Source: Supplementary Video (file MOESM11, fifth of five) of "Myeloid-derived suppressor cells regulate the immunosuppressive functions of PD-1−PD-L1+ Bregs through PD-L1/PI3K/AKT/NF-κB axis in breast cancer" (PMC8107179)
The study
The authors coculture mouse myeloid-derived suppressor cells (MDSCs) with B cells and ask whether PD-1 and PD-L1, a receptor and its ligand, play a part in how MDSCs influence B cells. MDSCs come from spleens of BALB/c mice bearing 4T1 mammary tumours; B cells come from spleens of normal mice.

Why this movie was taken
It belongs to a set of five conditions with control siRNA, PD-1 siRNA in MDSCs or PD-L1 siRNA in B cells. The file carries no label, so its condition is not certain; by file order it may be PD-L1 siRNA in B cells. B cells are labelled with the dye CFSE (green); MDSCs are unlabelled and seen in transmitted light. LPS and anti-CD40 were added. Single field, ×20 objective; the experiment was recorded for 24 h. Frame interval not given; no clock or scale bar is visible.

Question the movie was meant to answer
How do MDSCs and B cells move and contact each other in this condition, and how do contacts compare between conditions?

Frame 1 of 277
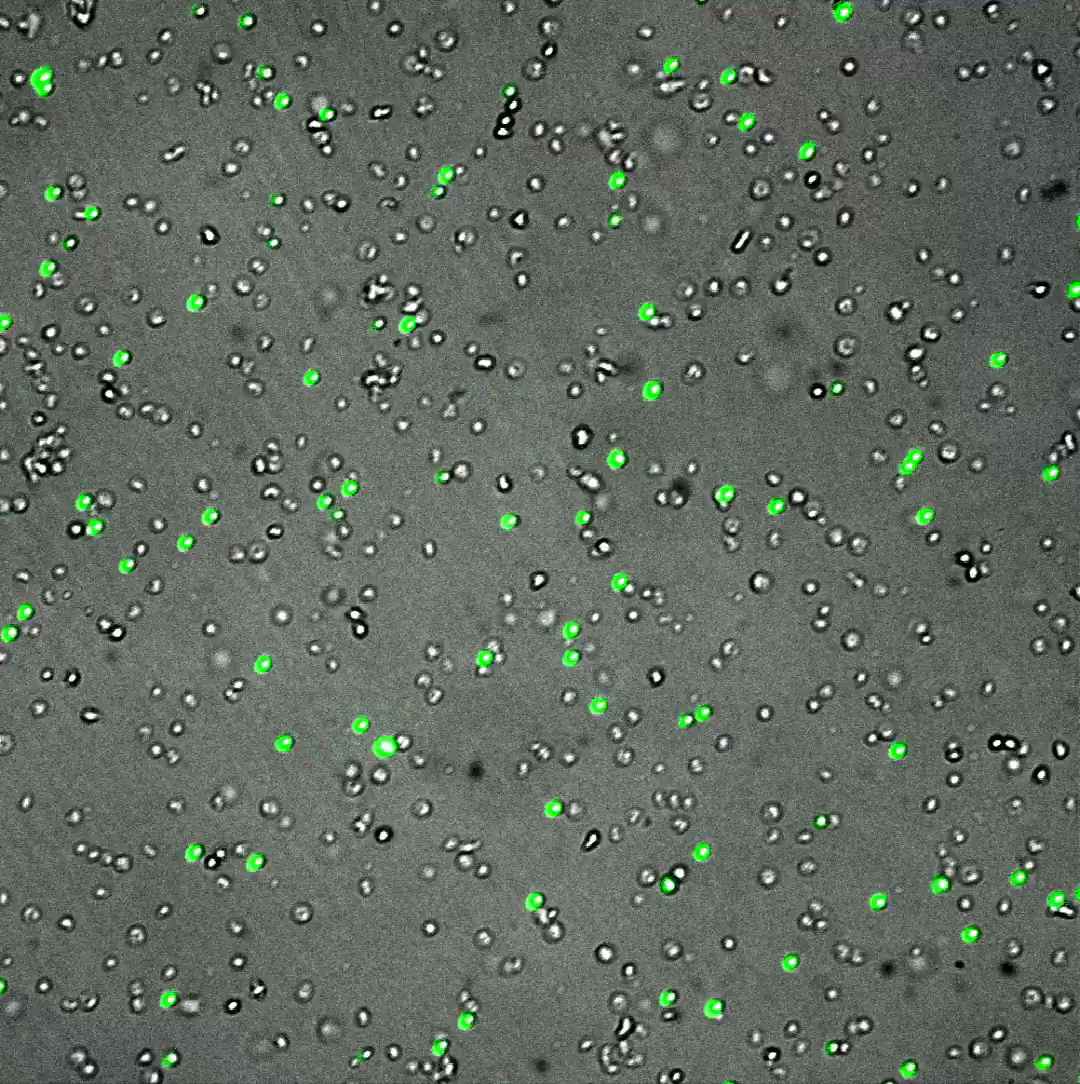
Two splenic immune populations have been put together and are still mostly separate. The B cells, from normal mice, carry CFSE, a dye that binds covalently to intracellular proteins and is halved at each division. The unlabelled cells should be mainly MDSCs, immature myeloid cells that expand in tumour-bearing hosts and restrain lymphocytes through soluble products and, in some settings, direct contact. LPS, through TLR4, and anti-CD40, standing in for T-cell help, push B cells toward growth, division and clustering, and can also activate myeloid cells. The experiment asks whether PD-1 on MDSCs engaging PD-L1 on B cells shapes their encounters; here B-cell PD-L1 may have been silenced, though the file does not confirm this.

At this moment most B cells are small, round and scattered singly or in pairs, as expected of lymphocytes not yet visibly activated. Unlabelled cells greatly outnumber them; most are round too, with a few elongated and some already in small clumps. Several B cells abut unlabelled neighbours, but at this density settling alone could produce that, so only persistence will reveal adhesion. The few small, dim CFSE-positive cells probably reflect uneven loading or poor viability rather than division, if this is early in the coculture.

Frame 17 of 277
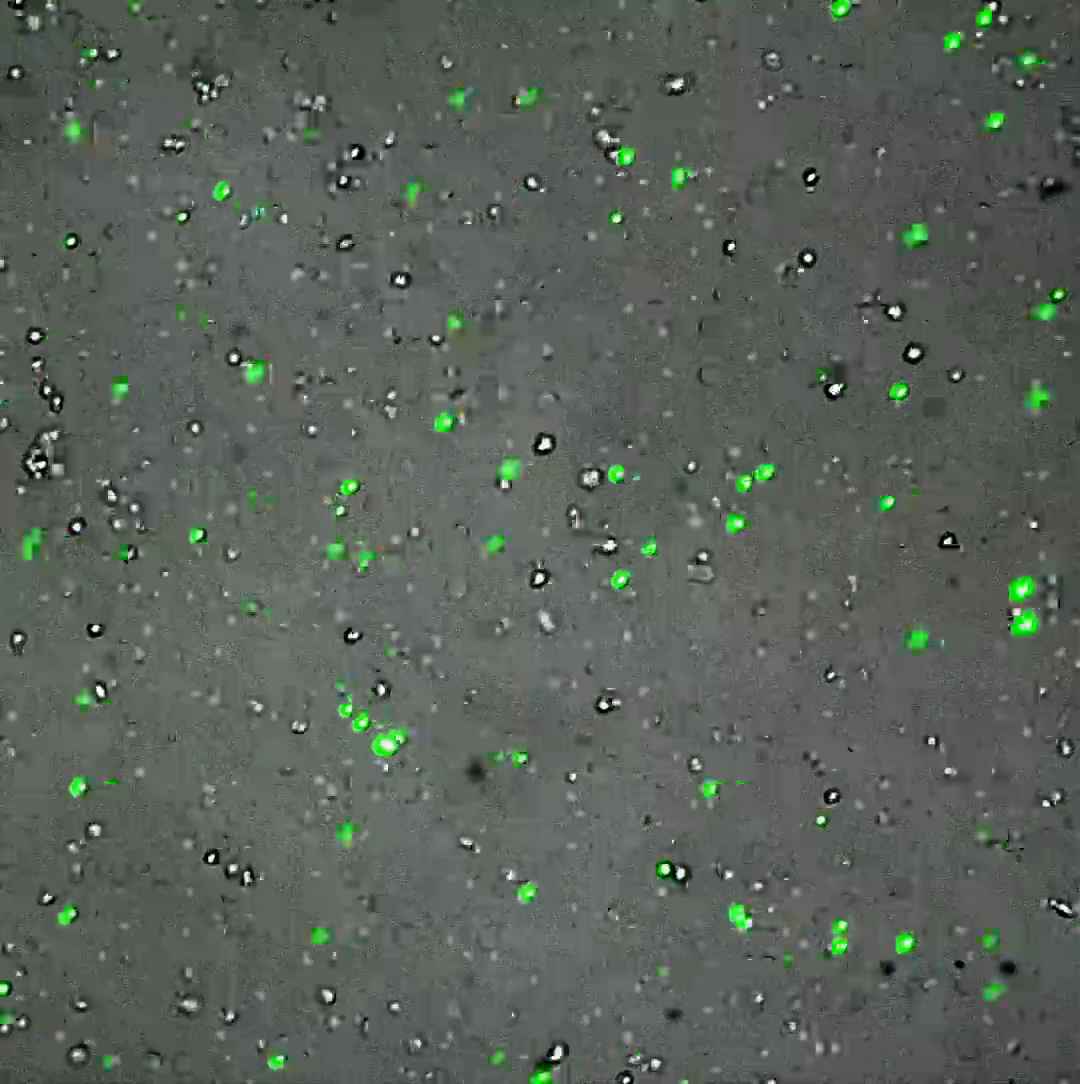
Most cells in this coculture are being carried rather than crawling. B cells and unlabelled neighbours glide along similar paths, slowing over the interval, which fits fluid flow acting on loosely settled cells. Directed migration would not explain such shared movement.

This drift helps distinguish attachment from proximity. One B cell toward the lower right holds its place with the same unlabelled neighbour throughout, a candidate MDSC–B-cell contact, though one or both may simply be stuck to the dish. Several small, dim CFSE-positive cells also stay put, perhaps adherent or unhealthy. A B-cell pair travels together, suggesting weak B–B adhesion, while others collect beside a stationary bright B cell, forming a short chain. Drift probably brings them there; LPS and anti-CD40 may favour retention.

The fading of many unlabelled cells and the blurred CFSE signals are largely video-encoding loss, so they do not show MDSC death or B-cell division. PD-L1 dependence cannot be judged from this one condition.

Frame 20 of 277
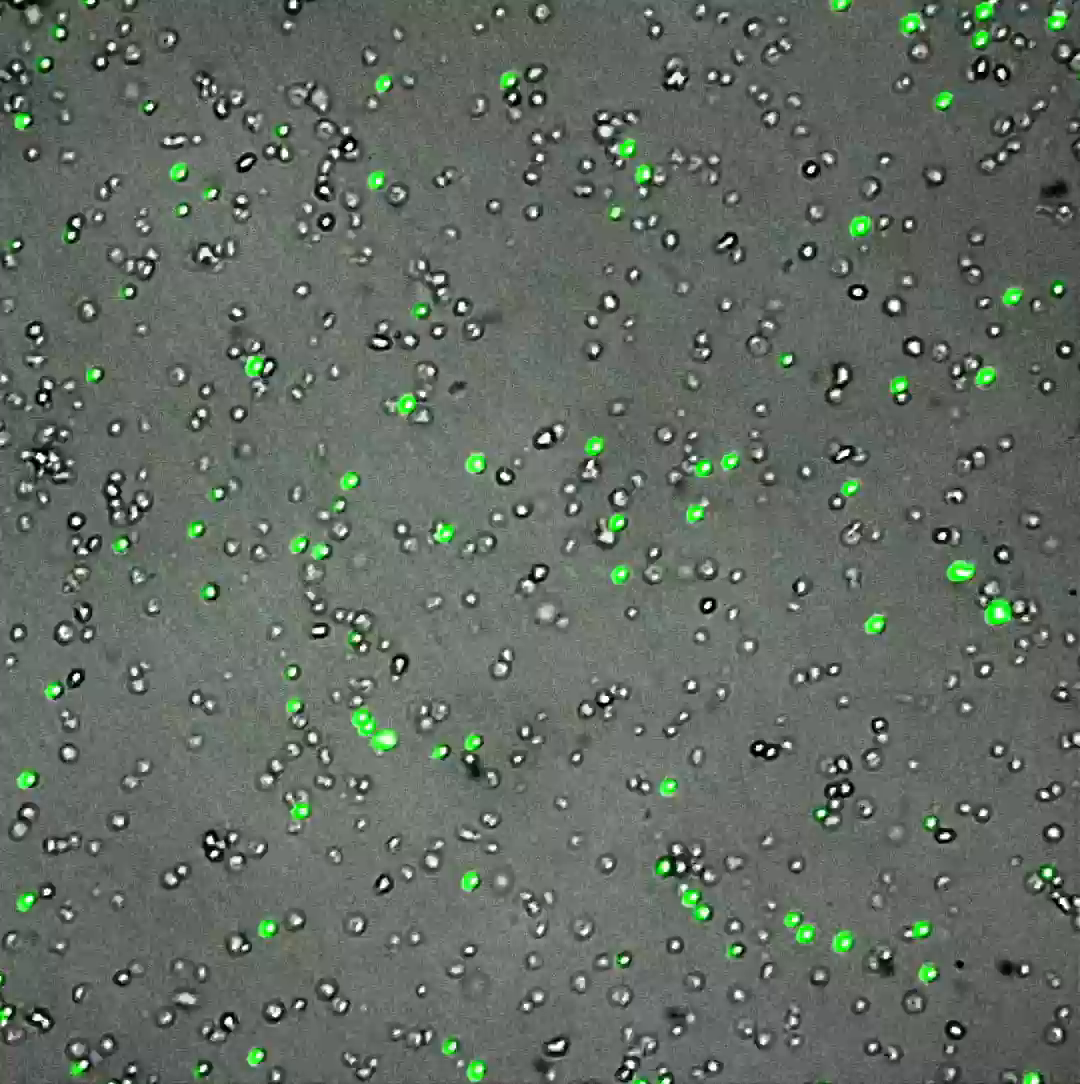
Drift still dominates this coculture, but cells now sort by how firmly they are held. Many B cells travel together in the same direction, while others barely move, including one beside the small unlabelled group near the upper centre, where a drifting B cell has now arrived. The two large bright B cells near the right edge separate because one lags at about half its companion's pace. The slower cell lies against unlabelled cells, so heterotypic adhesion may be braking it, though grip on the dish would do the same.

The candidate MDSC–B-cell contact at lower right persists, now visibly within a cluster of unlabelled cells; whether these just arrived is uncertain. The B-cell chain appears to have lost its outer members to the drift, weakening the idea of activation-driven retention: only cells touching the bright anchor remain.

The unlabelled population is abundant again with intact outlines, confirming that its fading was an encoding loss.

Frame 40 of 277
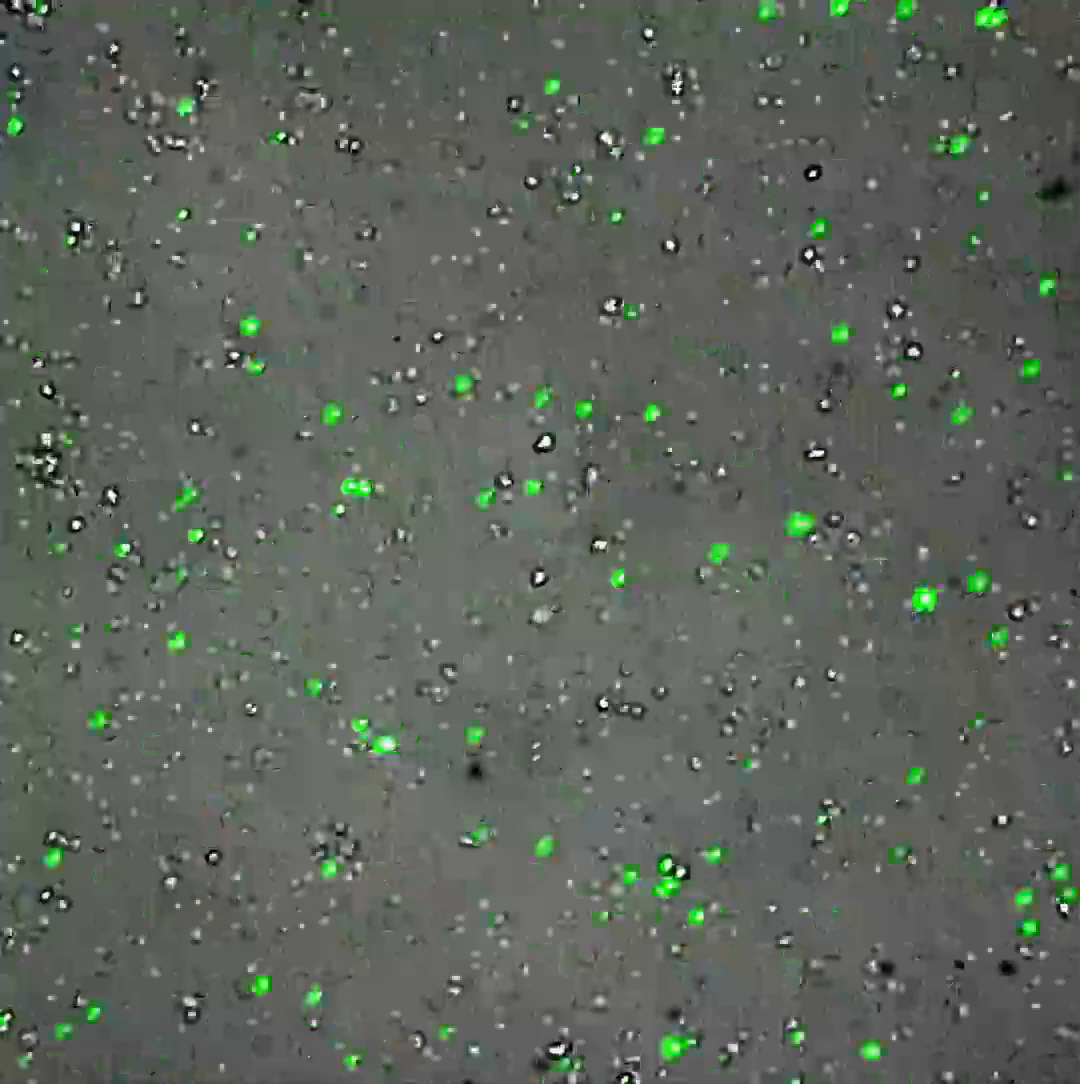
The coculture now separates anchored cells from a passing stream more sharply, and most B-cell encounters look like brief collisions. The slower of the two large bright B cells coasted to a stop early in the interval and stayed put while its companion drifted on. No unlabelled partner is clear beside it now, so grip on the dish seems likelier than the MDSC brake suggested earlier, although many drifting unlabelled cells are again lost to encoding.

Further up, a drifting B cell met a stationary one and slid past, and the B cells beside the upper-centre unlabelled group have moved on. One B–B encounter does hold: left of centre, a B cell drifts onto a stationary one at about frame 30 and is still pressed against it. It sits on the upstream side, so blockage could keep it there as well as adhesion.

The lower-right B cell still sits with its unlabelled neighbour. B cells beside it earlier have gone, while drift has delivered others, one now directly abutting, so this site probably acts as an obstacle as much as an adhesive hub. The bright anchor also keeps at least one close B-cell neighbour.

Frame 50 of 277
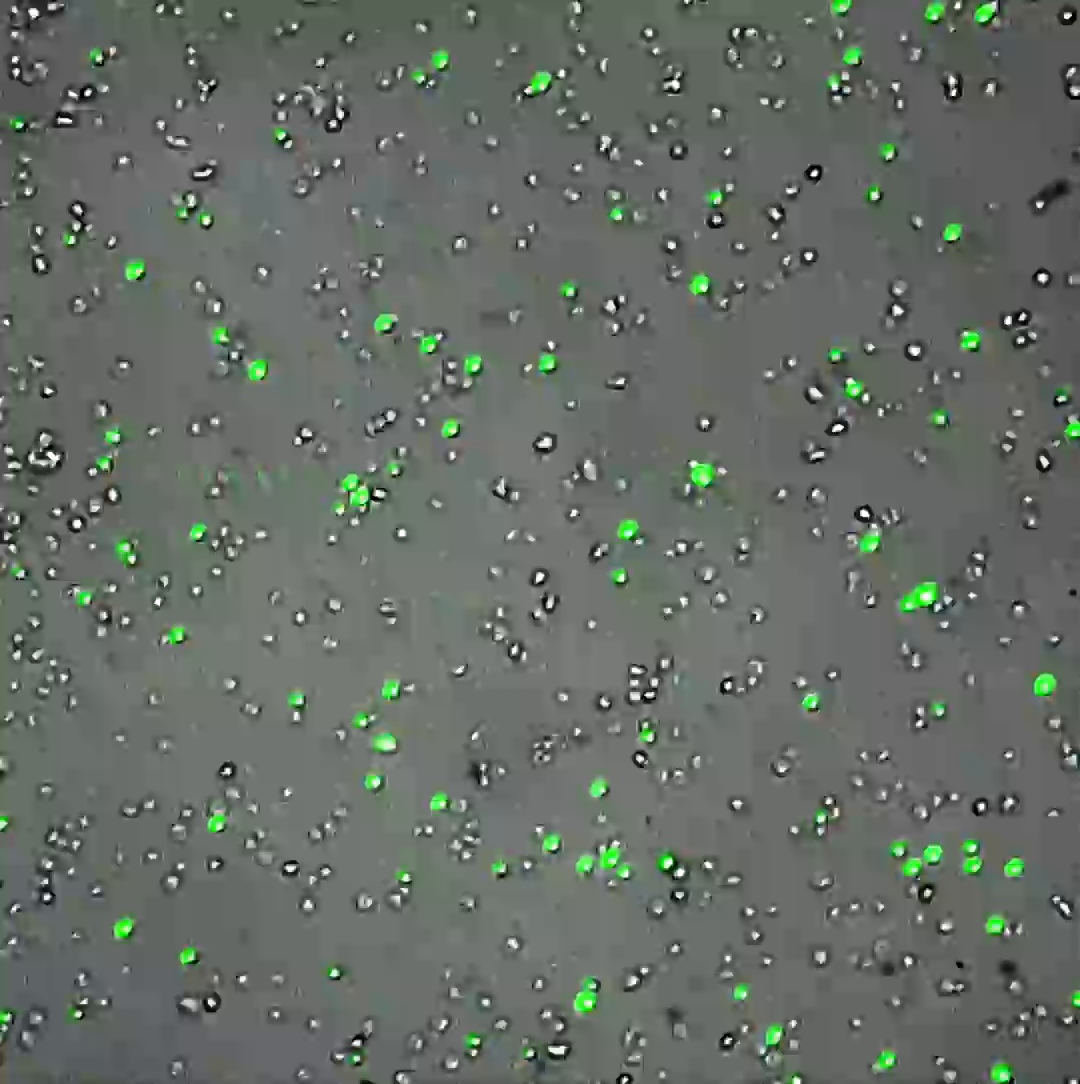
The stream is still delivering B cells to anchored neighbours and carrying most of them away, though a few contacts outlast the passing flow. Near the right edge, the large bright B cell stays put while one B cell passes above it. A second meets its upstream side and then apparently slides underneath to the downstream side, where it still touches. That could be weak B–B adhesion or a slow collision; staying downstream would favour adhesion. Unlabelled cells are visible close by again, so the earlier absence of a partner is weak evidence against an MDSC contact.

At lower right, the B cell of the candidate MDSC contact remains fixed, with unlabelled cells beside it. The B cells abutting it have left as a small group, so this hub did not hold them. Both the bright anchor and a small B-cell cluster left of centre keep close B-cell neighbours, consistent with local adhesion or shared grip on the dish. Neither division nor growing aggregates is evident, so any response to LPS and anti-CD40 is not yet visible.

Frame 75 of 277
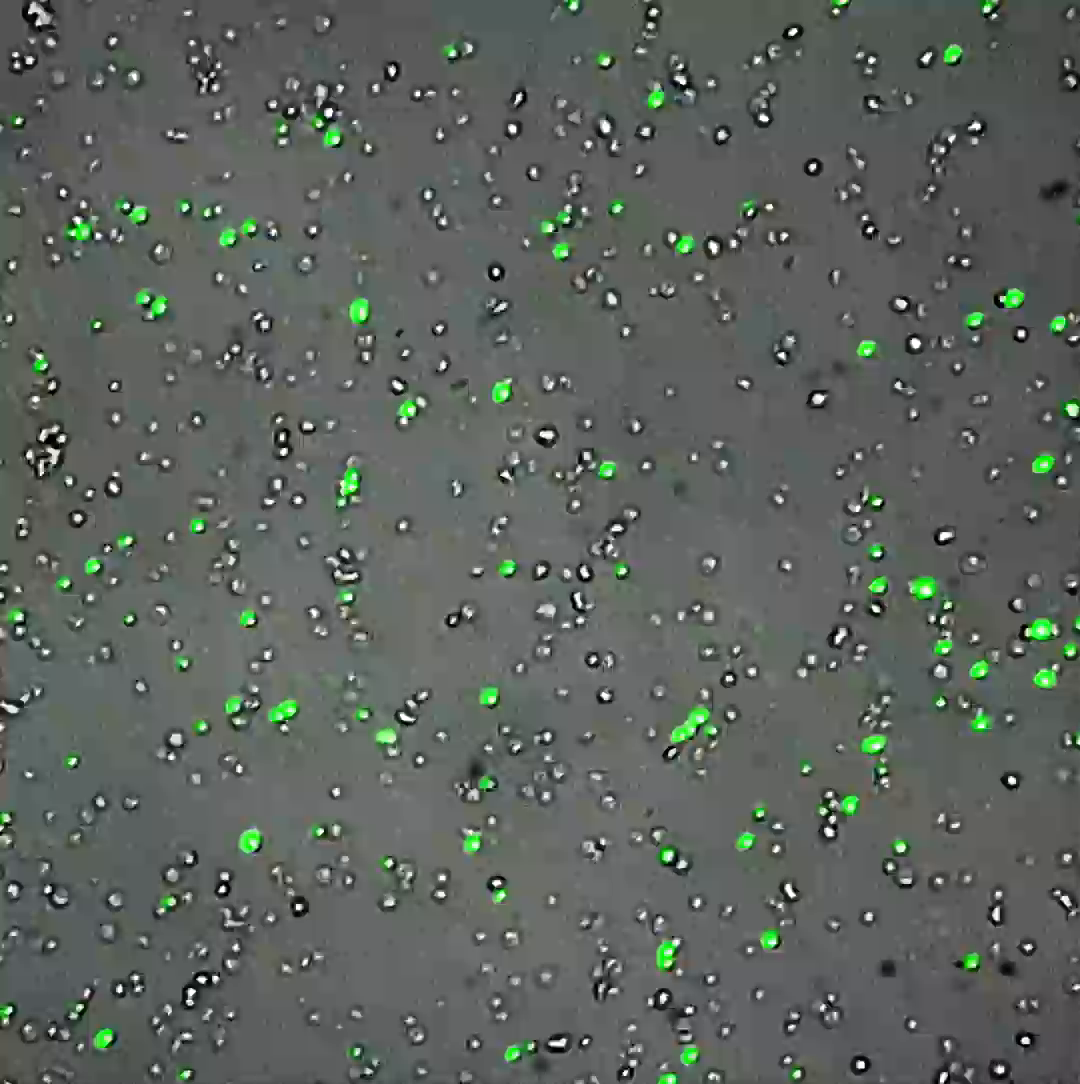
B cells are now sticking to one another better than to the anchored cells they meet. A loose group of about seven B cells at lower right draws together as it drifts, partly over a stationary unlabelled clump bearing a dim, small B cell. Some appear to lag briefly there, then leave as a compact chain of a few B cells that stays together in the stream. The clump may have braked and packed them, with B–B adhesion then holding them. LPS and anti-CD40 are known to promote homotypic B-cell aggregation, but collision and shared flow could also produce this.

The B cell touching the downstream side of the large bright cell near the right edge detached early, so that contact was probably a slow collision; later arrivals there also look transient. The small cluster left of centre has thinned. The lower-right candidate MDSC–B-cell pair persists, the longest-lived mixed contact followed here, though shared dish adhesion remains possible.

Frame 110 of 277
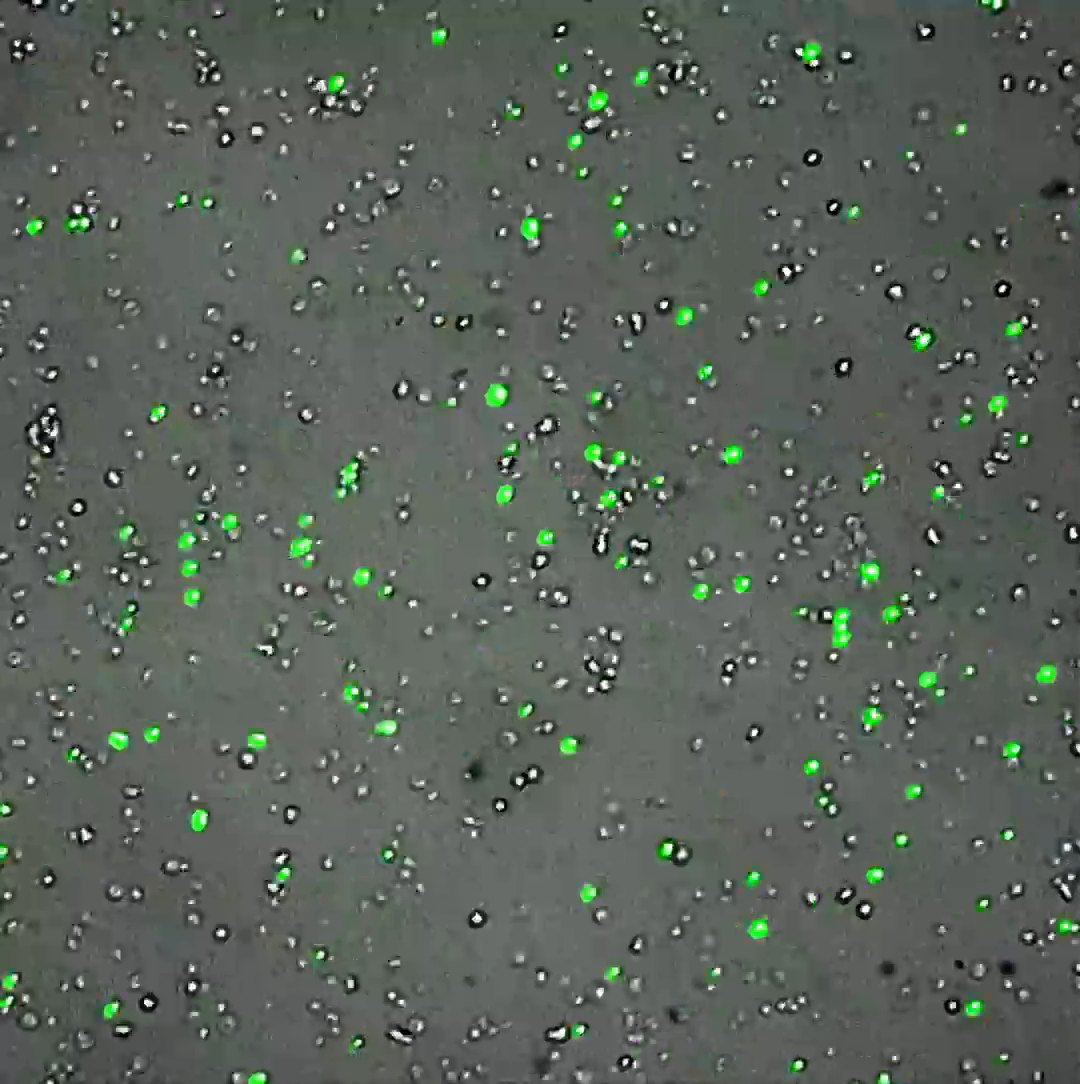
The coculture is now showing both loss and gain of anchorage as the stream quickens. The large bright B cell near the right edge held its place for most of the interval while a passing B cell briefly piled onto it, then moved on. Late on, as the drift sped up, its site emptied; the same bright cell now lies downstream, so it has probably detached. Greater drag or collisions could have broken its grip, which argues against a firm, lasting attachment.

In the upper right, two drifting B cells are caught in quick succession, at about frames 90 and 98. Each stops where it meets an unlabelled cell that was already anchored, and stays through the faster flow. The second comes to rest on the downstream side of its partner, where blockage could not hold it, so MDSC–B-cell adhesion is more plausible here, though the B cell may be gripping the dish. The lower-right pair also persists, its B cell likewise downstream of its neighbour.

B–B adhesion remains plausible: a small B-cell chain appears to rotate without separating. The earlier compact chain can no longer be traced confidently. No division or progressive aggregation is evident.

